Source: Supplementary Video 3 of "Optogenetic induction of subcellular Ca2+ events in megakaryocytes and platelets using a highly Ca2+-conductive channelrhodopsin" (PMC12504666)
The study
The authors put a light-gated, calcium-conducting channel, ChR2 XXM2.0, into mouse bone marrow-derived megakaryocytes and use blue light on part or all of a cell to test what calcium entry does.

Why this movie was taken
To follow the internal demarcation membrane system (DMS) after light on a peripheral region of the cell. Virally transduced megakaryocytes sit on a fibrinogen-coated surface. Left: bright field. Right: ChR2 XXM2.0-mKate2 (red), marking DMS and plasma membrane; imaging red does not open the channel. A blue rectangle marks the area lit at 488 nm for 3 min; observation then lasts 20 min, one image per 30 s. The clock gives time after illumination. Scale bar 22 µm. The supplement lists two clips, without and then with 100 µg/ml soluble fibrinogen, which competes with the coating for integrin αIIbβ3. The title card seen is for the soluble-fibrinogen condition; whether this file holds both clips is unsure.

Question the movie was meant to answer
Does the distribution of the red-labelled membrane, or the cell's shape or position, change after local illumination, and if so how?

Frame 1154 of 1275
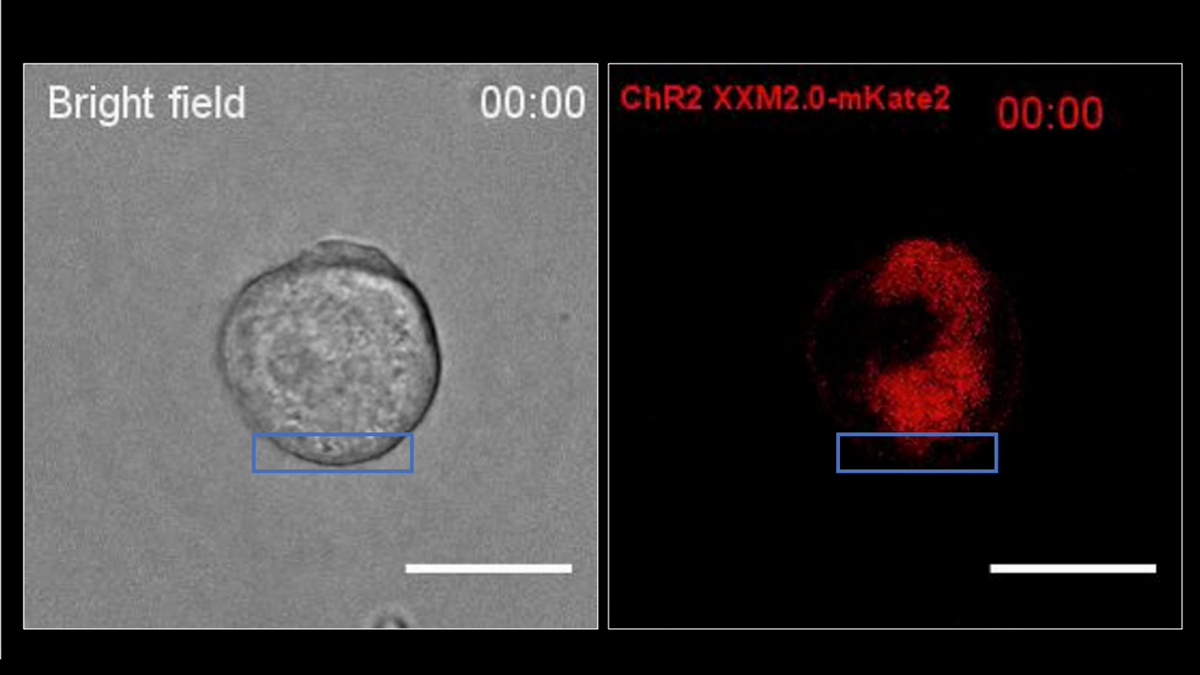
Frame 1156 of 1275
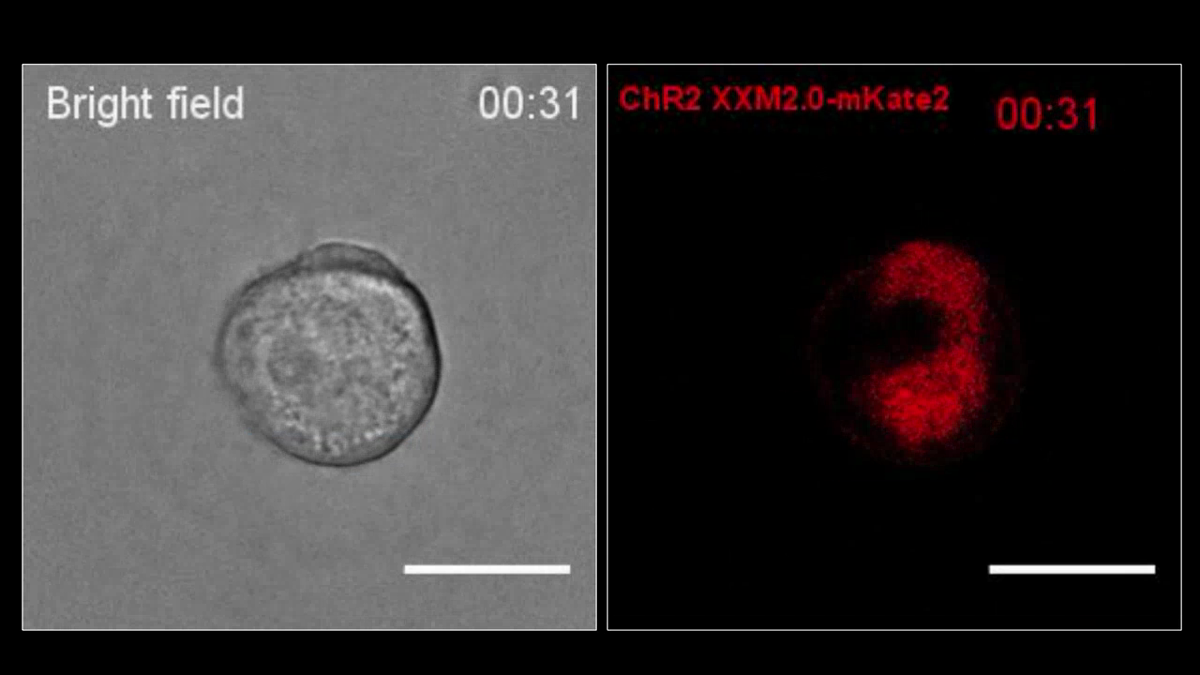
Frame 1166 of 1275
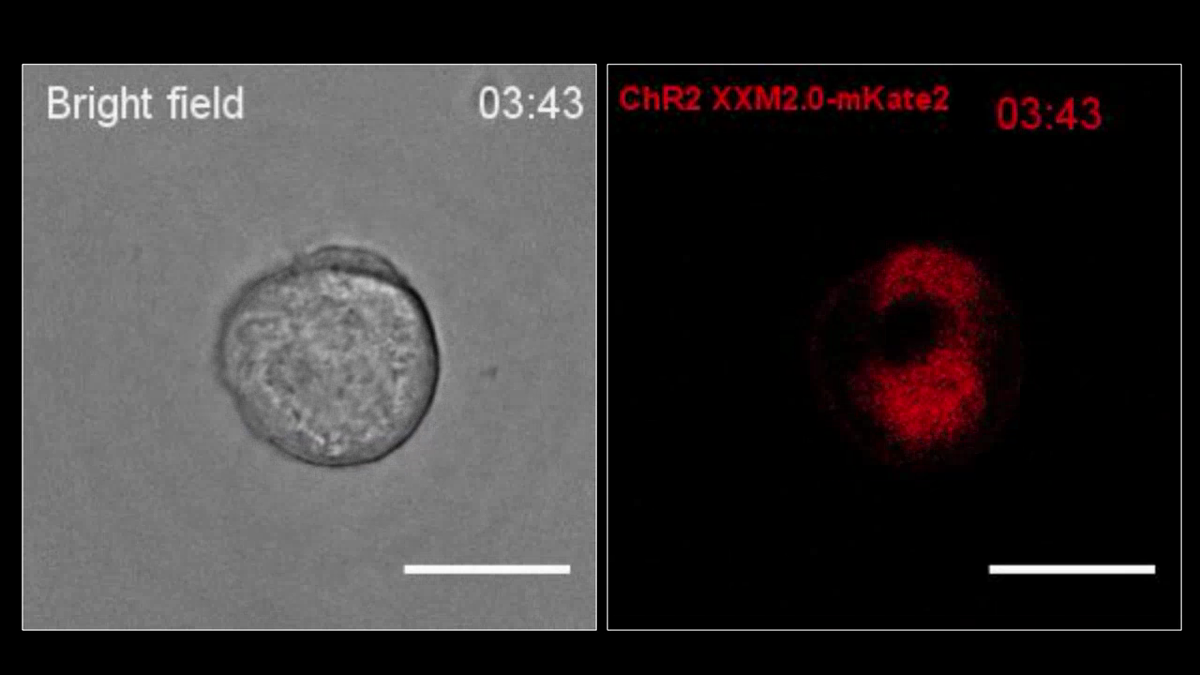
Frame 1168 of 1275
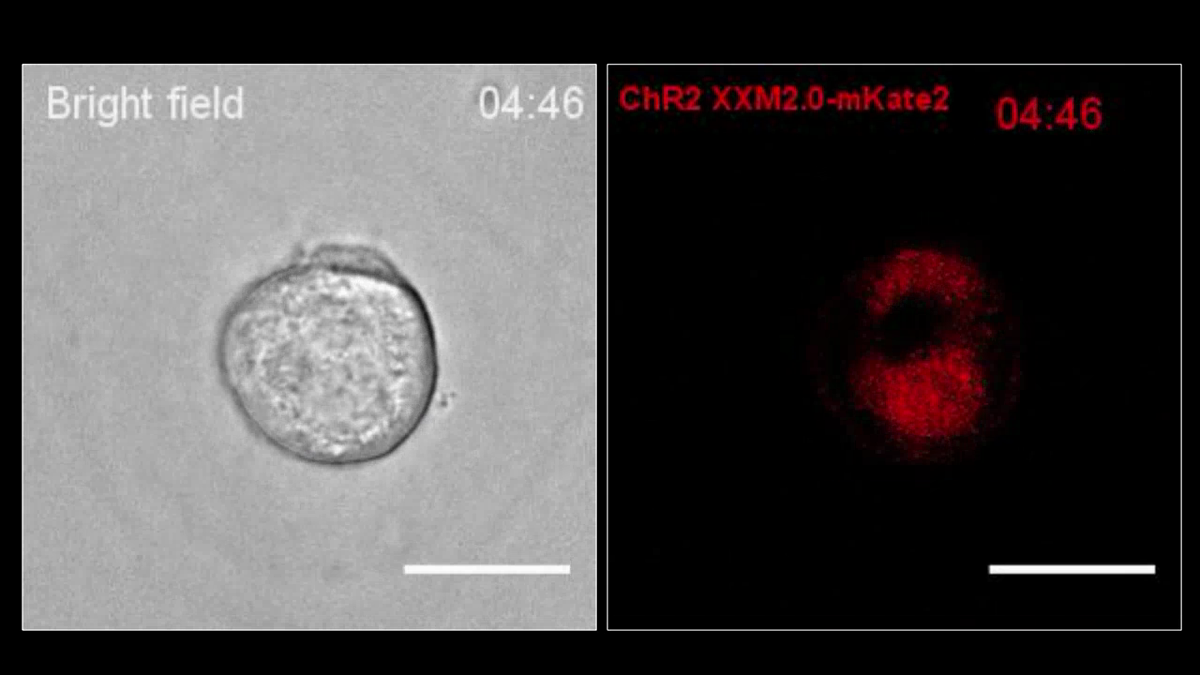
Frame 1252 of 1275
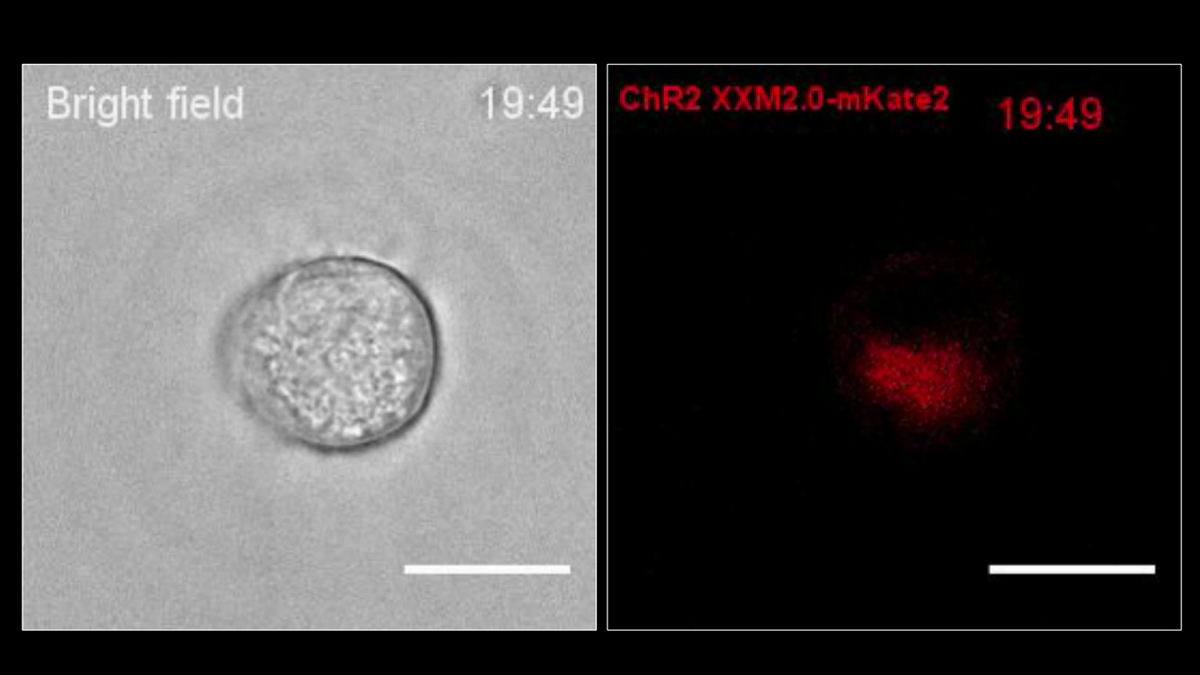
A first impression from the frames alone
Probable nucleus takes up the pole away from the lit edge as the DMS connection changes flank. Seen: the hollow is open on one flank at first. By 10:05 the old bridge has gone and a thin labelled strand borders the opposite flank. A curved bright-field contour lies near that strand at 10:05 and is still seen at 19:49, when the hollow fills much of the half facing away from the light. Established: megakaryocyte nuclei are large and lobed and exclude the DMS. Inference: the nucleus may be moving or turning and displacing the soft DMS, so nuclear repositioning could be the primary event and DMS polarity its consequence. A turn of the whole cell could give a similar change of flank.

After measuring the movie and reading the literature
Dark hollow shifts away from the lit side
In the one megakaryocyte that could be tested, an unlabelled hollow that is probably the nucleus appears to shift about 4 µm toward the unlit half after local light, but surrounding bright-field texture does not travel with it and membrane loss starts first, so neither a true nuclear movement nor a nuclear cause is shown.

In fixed cells of this study the lobed nucleus fills the holes in the labelled membrane. The hollow in this live cell is therefore probably nucleus, but no DNA was stained, and only one cell can be tested.

Two tests went against the first reader's interpretation. First, if a nucleus slid through the cell, bright-field structure at its starting place might travel with it. It did not: texture there moved up and left by 7 and 11 pixels while the hollow moved up and right, and a nearby dark disc went down. A planted disc following the hollow's path was recovered to a pixel. Bright field also carries granules above and below, so this weakens rather than excludes nuclear motion. Second, upper membrane signal had fallen 21%, against 5% below, before the hollow clearly moved. Nor is the lower membrane pushed toward the light: its border recedes 2.7 µm, with the cell edge.

The observation itself stands. The hollow is nearly still for four minutes, then shifts about 4 µm to the right and toward the unlit half, mostly by 11 minutes. The right bridge falls from 0.63 to 0.07 of lobe brightness while a left strand rises from 0.05 to a peak of 0.38. Texture turns about 9 degrees counter-clockwise, opposite to the hollow, so an in-plane turn of the whole cell is not the cause.

Much of the flank change may be a matter of depth. The paper's Z-stack panel before light already shows the hollow ringed on both sides, so the left strand probably entered the imaged plane. Rims soften throughout, including during the shift, the hollow's section grows, and the shift begins at a bright-field brightness step. At 20 minutes the Z-stack panel shows the hollow higher and the upper membrane thinner, against focus drift alone; a slow roll would alter a projection too. I judge a changing section through a rolling or tilting cell, with real membrane loss, slightly likelier (45%) than nuclear movement within the cell (35%). A nuclear cause is unlikely (5%).

The paper pictures this cell (Fig. 6d,e) and plots membrane centre-of-mass, about 3 µm even under control red light. Nuclear movement is not mentioned in the passages I read or the supplement text. Nuclear polarization is known in erythroblasts. No other movie here offers a test. A live DNA dye, surface beads and timed Z-stacks would decide whether the nucleus moves relative to the cell, and when.

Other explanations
(1) Nucleus truly shifts within the cell, alongside but not driving DMS loss, about 35%. For: Fig. 6e Z-stack panels show the hollow higher at 20 min; a bright-field contour borders it; texture turns about 9 deg counter-clockwise while the hollow goes clockwise by about 33-47 deg. Against: texture at the starting site moves up-left, a nearby dark disc down. Caveat: wide-field bright field may be dominated by granules above or below the nucleus. Z-projection would also change with a roll.
(2) Nucleus moves first and pushes the DMS toward the light, about 5%. Against: upper DMS falls 21% before the hollow moves; the lower DMS border recedes from the light.
(3) Focus drift alone, about 10%. For: softening rims, step at 4:46. Against: upper DMS is also reduced in the Z-stack panel; loss is regional.
(4) In-plane turn of the whole cell, or bleaching alone, together under 5%: wrong sense of turn; loss -86% versus -33%.
(5) The hollow is a vacuole or engulfed cell, about 10%, overlapping the others.

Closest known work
Nearest, opened: PMC12504666, the source: same cell and DMS polarization; nucleus not discussed in the passages read. Left as new: only the description of the hollow's apparent shift and flank switch in one cell.
PMC5481742 (opened passages): Cdc42/RhoA downstream of GPIb control DMS polarization in megakaryocytes; no live nuclear displacement in those passages.
PMC7366696 (opened passages): Cdc42 and dynein in nuclear polarization of erythroblasts; same idea of a nucleus taking one pole, other cell type, no local calcium.
PMC4701494 (search abstract only): calcium uptake needed for erythroid enucleation.
PMC6211653 (opened passages): EM of intravasating megakaryocytes with protruding nucleus; static.
PMC11186502 and PMC12364889, opened passages: centrosome clustering; Cdc42 at the DMS; neither addresses nuclear displacement there.

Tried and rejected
In-plane rotation: rejected; the 2-degree search under-reads small turns because steps are quantised. Splice as sole cause: rejected, focus change at 4:46 not. Bleaching alone: rejected. DMS advancing toward the light: not seen, border recedes. Nucleus first: order is the reverse. Bright-field texture following the hollow: tested with a working positive control, not found. Enclosure tracking after 12 min: unusable. Bright-field granularity as a nuclear signature: no help, the hollow (7.8-8.8%) was not smoother than the lower lobe (6.2-7.9%), which also counts against an obvious smooth nucleus there. Repeats: no testable cell.

